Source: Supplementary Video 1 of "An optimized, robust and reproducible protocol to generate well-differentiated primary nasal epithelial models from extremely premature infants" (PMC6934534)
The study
The authors collect nasal epithelial cells by brushing from extremely premature infants (at term-corrected age) and healthy adults, expand and freeze them, then grow them on porous Transwell inserts at air-liquid interface (medium below, air above). They assess the cultures' structure and function by microscopy and electrical resistance.

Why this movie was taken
Cultures were checked by light microscopy for cell-layer appearance, mucus and cilia. This appears to be one such recording of a living culture. It is a single grey-scale transmitted-light panel with no fluorescent marker, so brightness reports optical contrast only. No label says whether the donor was an adult or a preterm infant, nor the culture day. The printed clock runs from 0:00:00 to 0:00:09 (read as h:mm:ss, about 9 s) over 185 frames. Scale bar 20 µm.

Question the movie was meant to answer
Is there any movement in the cell layer, and if so, where in the field and with what pattern over time?

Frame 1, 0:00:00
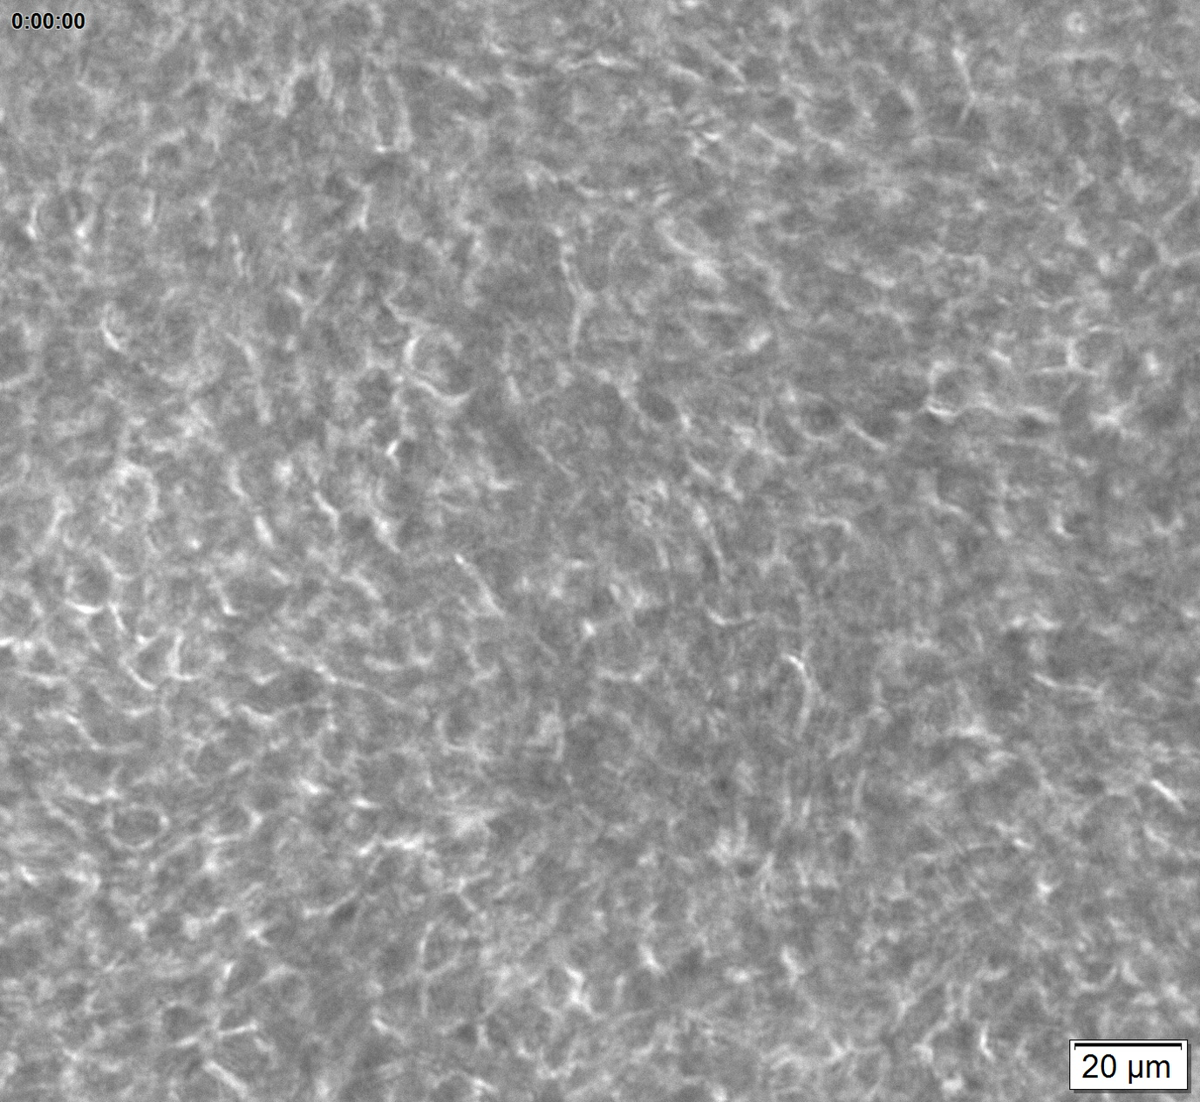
Human nasal epithelial cells have formed a crowded, continuous sheet here. Curved borders and partial rings, many around 8–12 µm across, abut throughout the field with no bare gaps. The outlines are incomplete and overlapping, as expected if light passes through several cell levels and the porous insert; contrast comes from refraction at cell edges, so it cannot identify cell types.

In airway cultures generally, basal cells exposed to air on one side and medium on the other give rise to ciliated and mucus-secreting cells, joined near the top by tight junctions that create electrical resistance. Each mature ciliated cell carries a couple of hundred motile cilia, in which ATP-driven dynein slides microtubule doublets to bend the shaft, typically several to over ten times a second in nasal cells. Coordinated beating moves mucus and its trapped particles; in the infant's nose this is a first line of defence.

The recording asks whether this sheet contains working cilia, and where. Nine seconds could span dozens of beats but is too short for appreciable cell migration. At this instant the layer looks confluent and intact. Individual cilia are not resolved, and a still cannot reveal beating, so ciliation and mucus transport remain open; fast, local, repeating flicker on fixed cells would support active cilia.

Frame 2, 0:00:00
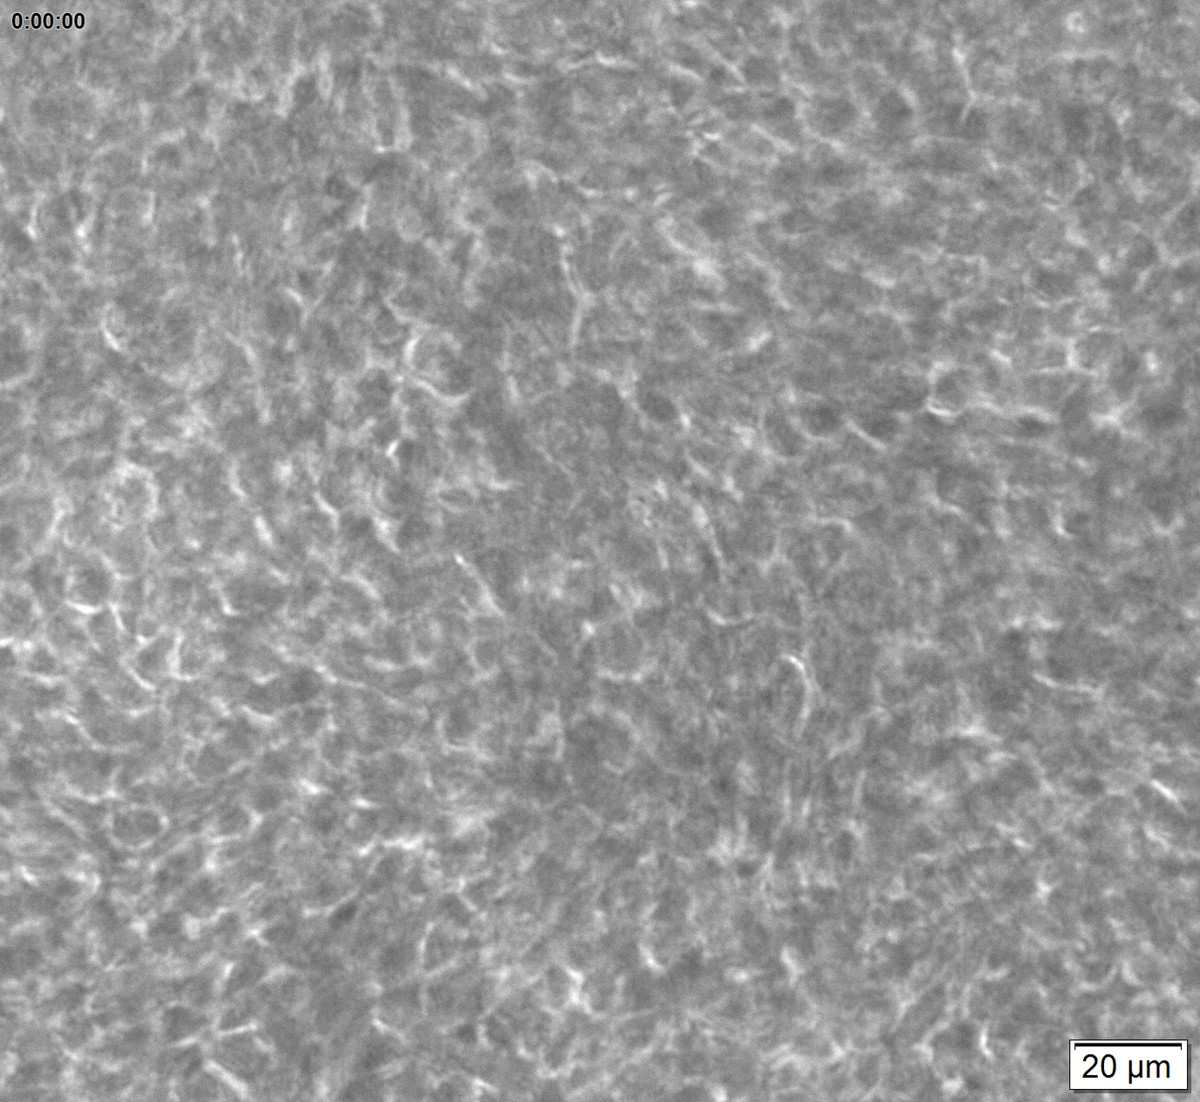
The epithelial sheet holds still while fine contrast over most of it shifts within about a twentieth of a second, which is what beating cilia above anchored cells would produce, though two instants cannot prove it. The strong curved cell borders keep their shape and place, including the long arc in the lower centre. Beside it, the texture over a rounded cell profile changes, but similar changes appear over cells across the whole sheet.

A few patches stay nearly still and show how small the camera noise is; elsewhere the change is about two and a half times larger. That patchiness argues against drift, a focus change or lamp flicker, which would alter all areas alike. Many cells therefore seem to have something moving over them, probably cilia caught at another point in their stroke, while the still patches could be non-ciliated cells. No cilium is resolved, and neither cell migration nor directed mucus transport is visible. A pattern that returns to its starting point would strengthen the case for beating.

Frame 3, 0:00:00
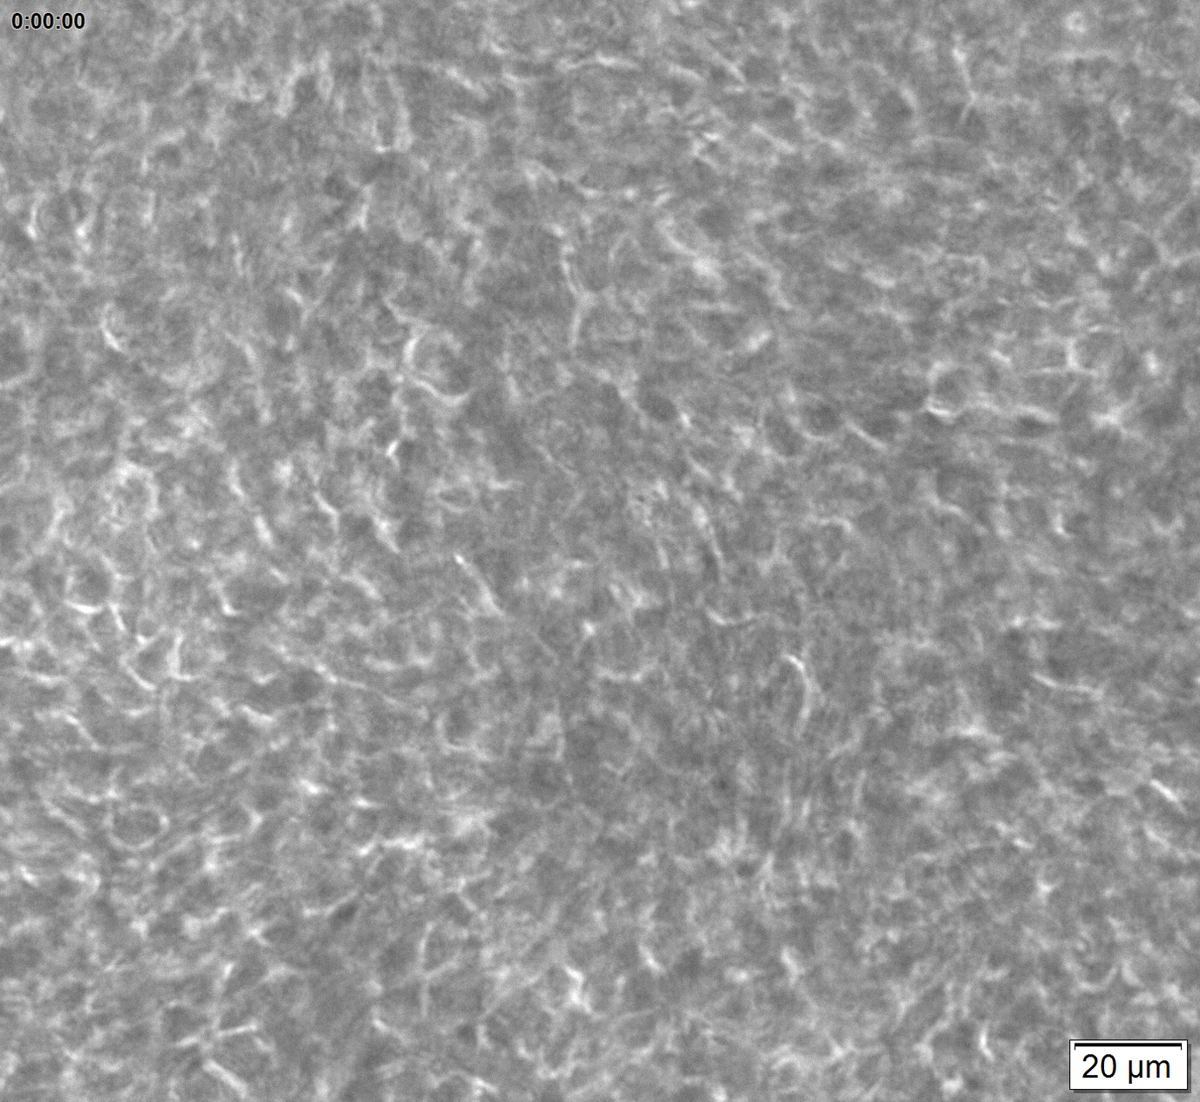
The epithelium still shows no net displacement. Its anchored cells keep their places while contrast over them changes again, which fits cilia or surface fluid moving above a fixed layer. In one part of the sheet, the row of dark rounded cell profiles, the bright crescent bordering one of them and the forked border nearby all hold position, while the soft grey texture between them shifts. The same rapid change continues over most of the sheet, and the few still patches remain still.

After two steps, about a tenth of a second, the texture is as different from the start as it was after one. The differences do not grow with time, so nothing is yet seen to be carried away or rebuilt, although two steps cannot show a cycle. Many ciliated cells, beating out of step, could give this pattern, as could stirred mucus; camera noise alone is too small. Neither a wave crossing neighbouring cells nor carried mucus is visible, so coordinated transport is unproven.

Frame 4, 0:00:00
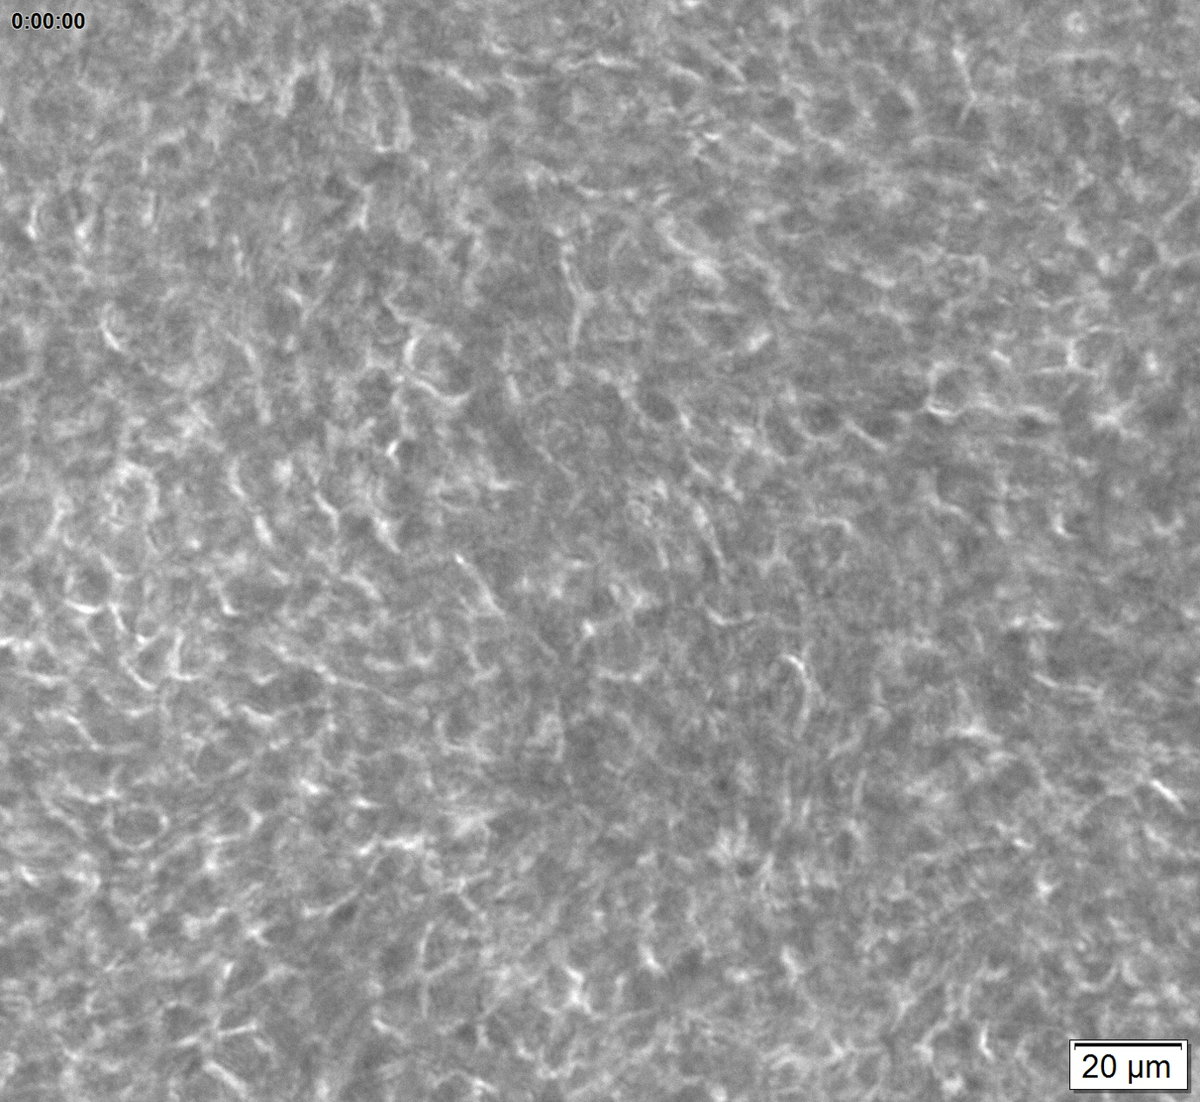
The texture over the cells now swings back toward its first state, as expected if their cilia are completing a beat. About 0.16 s after the start, the sheet resembles the first instant more closely than it resembles the moment just before, while the long arc, the fine streaks below it and the bright junction-like spots keep their places. This return is seen over most of the sheet and is absent from the still patches.

A cycle of about three frames corresponds to roughly six beats per second. At about 18.5 frames per second, however, beating at about twelve per second would look the same, so the true rate is ambiguous; both values are within the range known for nasal cilia in culture, 5–17 Hz at body temperature (PMC12193728). The return is partial, as expected if neighbouring cells beat at slightly different rates.

Rippling surface fluid could also oscillate, but probably only because cilia drive it. No shaft is resolved and no particle is carried across the cells, so neither a travelling wave nor mucus transport is shown.

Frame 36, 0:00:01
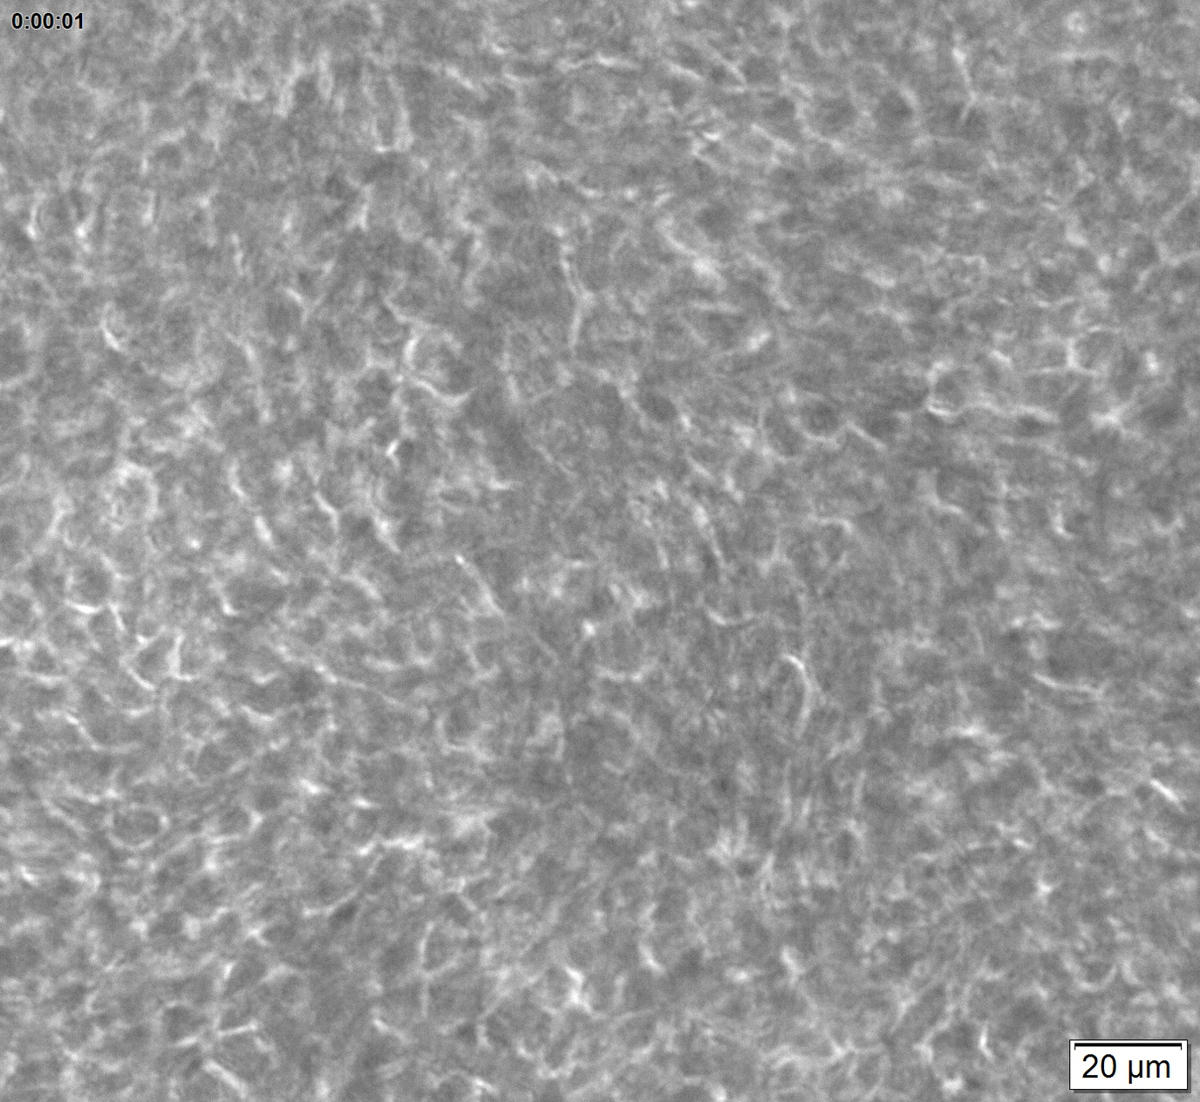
The epithelium now shows two kinds of motion above its anchored cells, a rapid oscillation that keeps returning and a slower change that does not. Over most of the sheet, the difference across nearly two seconds is no larger than from one instant to the next, as expected of cilia repeating their strokes. The long arc, the streaks below it and the short oblique border to its right keep their shape and place.

In a strip along one side, reaching from above the bright-edged cell past the oblique border, contrast has changed about twice as much as it does between neighbouring instants. The cells under this strip also oscillate, so cilia work there too, but a repeating stroke alone would leave no such build-up. A mucus film or other loose material moving above the layer could alter its contrast in this way, as could a local change in cell height; a focus change should have affected the rest of the sheet as well.

Beating faster than about 9 Hz would still look falsely slow at this frame rate. Cilia are not resolved, and mucus clearance is not yet shown.

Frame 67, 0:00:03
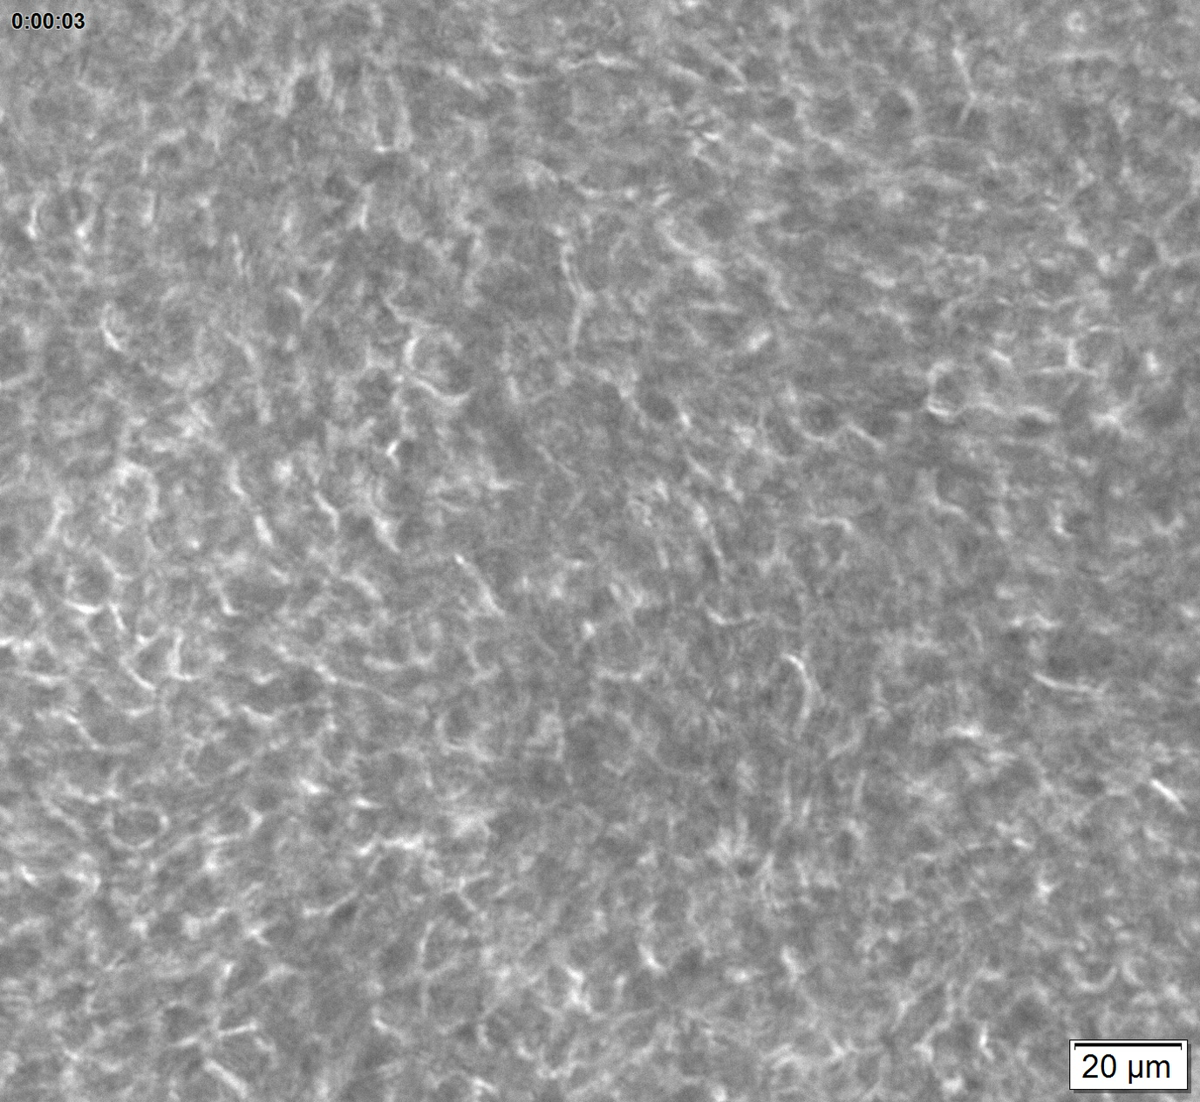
The ciliated areas keep oscillating at the same strength while the slow change in the strip along one side goes on. The forked border, the row of dark rounded cell profiles and the bright-edged cell beside them are still anchored. Across most of the sheet the texture differs from nearly two seconds ago no more than it does from moment to moment, so the rapid activity is a steady cycle, probably dynein-driven beating.

In the strip, which runs through the bright-edged cell and on past the oblique border, the difference is again about twice the momentary one, and larger still when compared with the start. The upright edge of the bright-edged cell is beginning to lose contrast while its lower edge does not. Such uneven fading suggests that something above or below this cell is shifting in the light path, perhaps mucus, rather than the whole cell moving.

Camera noise is too weak to explain either kind of change. No cilium is resolved, and what moves in the strip carries no label.

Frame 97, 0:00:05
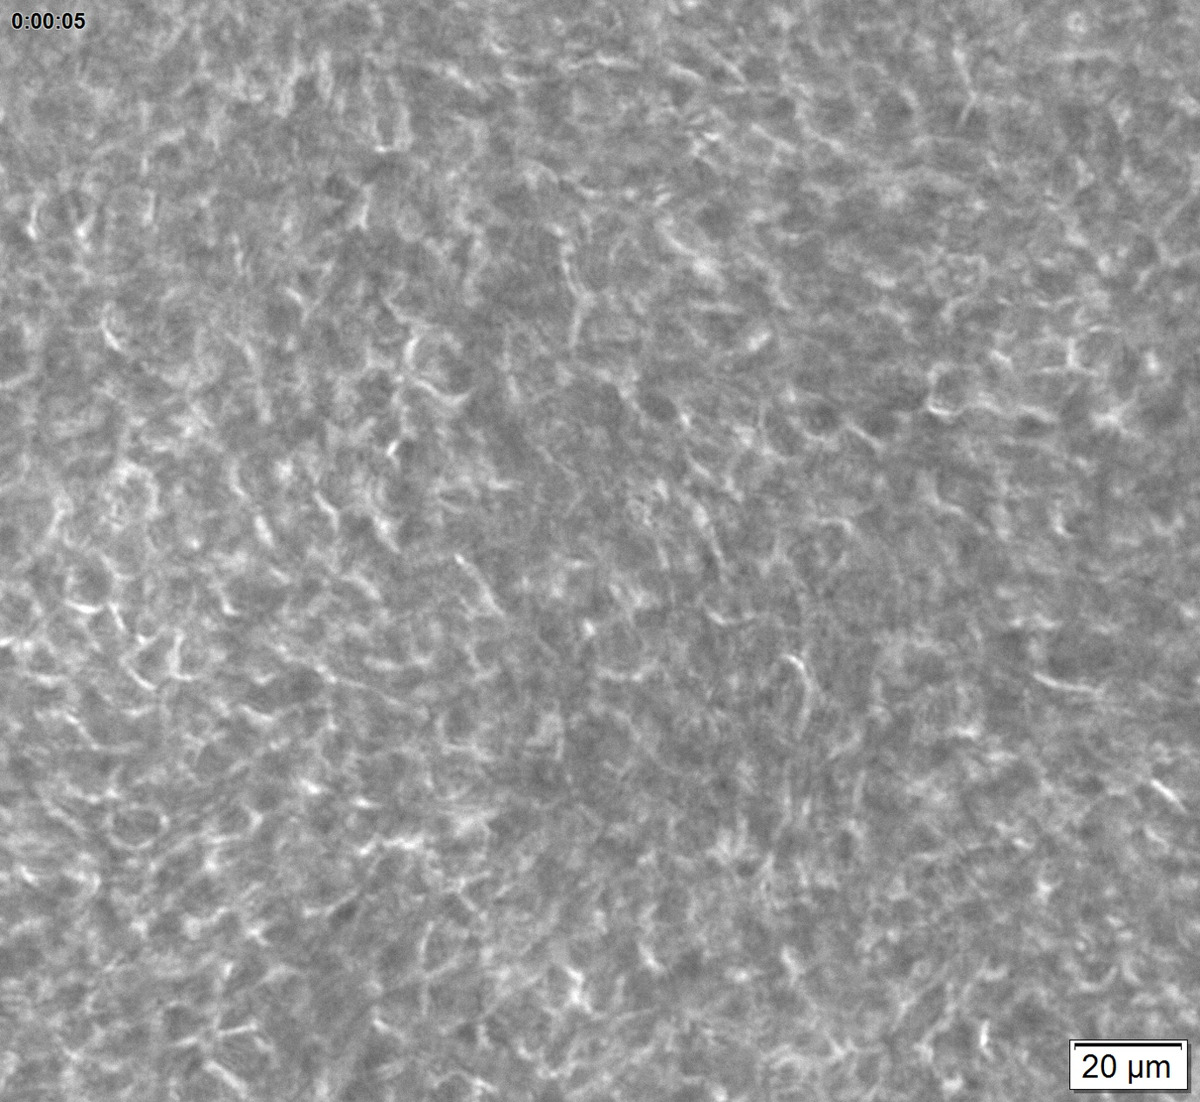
The epithelium stays anchored and its ciliated areas keep oscillating about halfway through the recording, while contrast in the strip along one side slides slowly across the fixed cells. The long arc, the oblique border and the lower edge of the bright-edged cell hold their places. Within the strip, the patches of change do not simply flicker. They shift together at roughly 1 µm per second, along the direction from the bright-edged cell's level toward that of the oblique border.

A common direction at several separate sites, over cells that do not themselves move, is what a thin film of mucus or loose material gliding over the surface would give. Ciliary strokes with a net direction could drive it, but fluid flow or settling in the dish could too, and material below the cells cannot be excluded because the depth is unknown.

The rapid oscillation elsewhere does not build up, as expected of cilia that return to the same position each stroke. No stroke or discrete particle is resolved, so the link between beating and this drift is a guess.

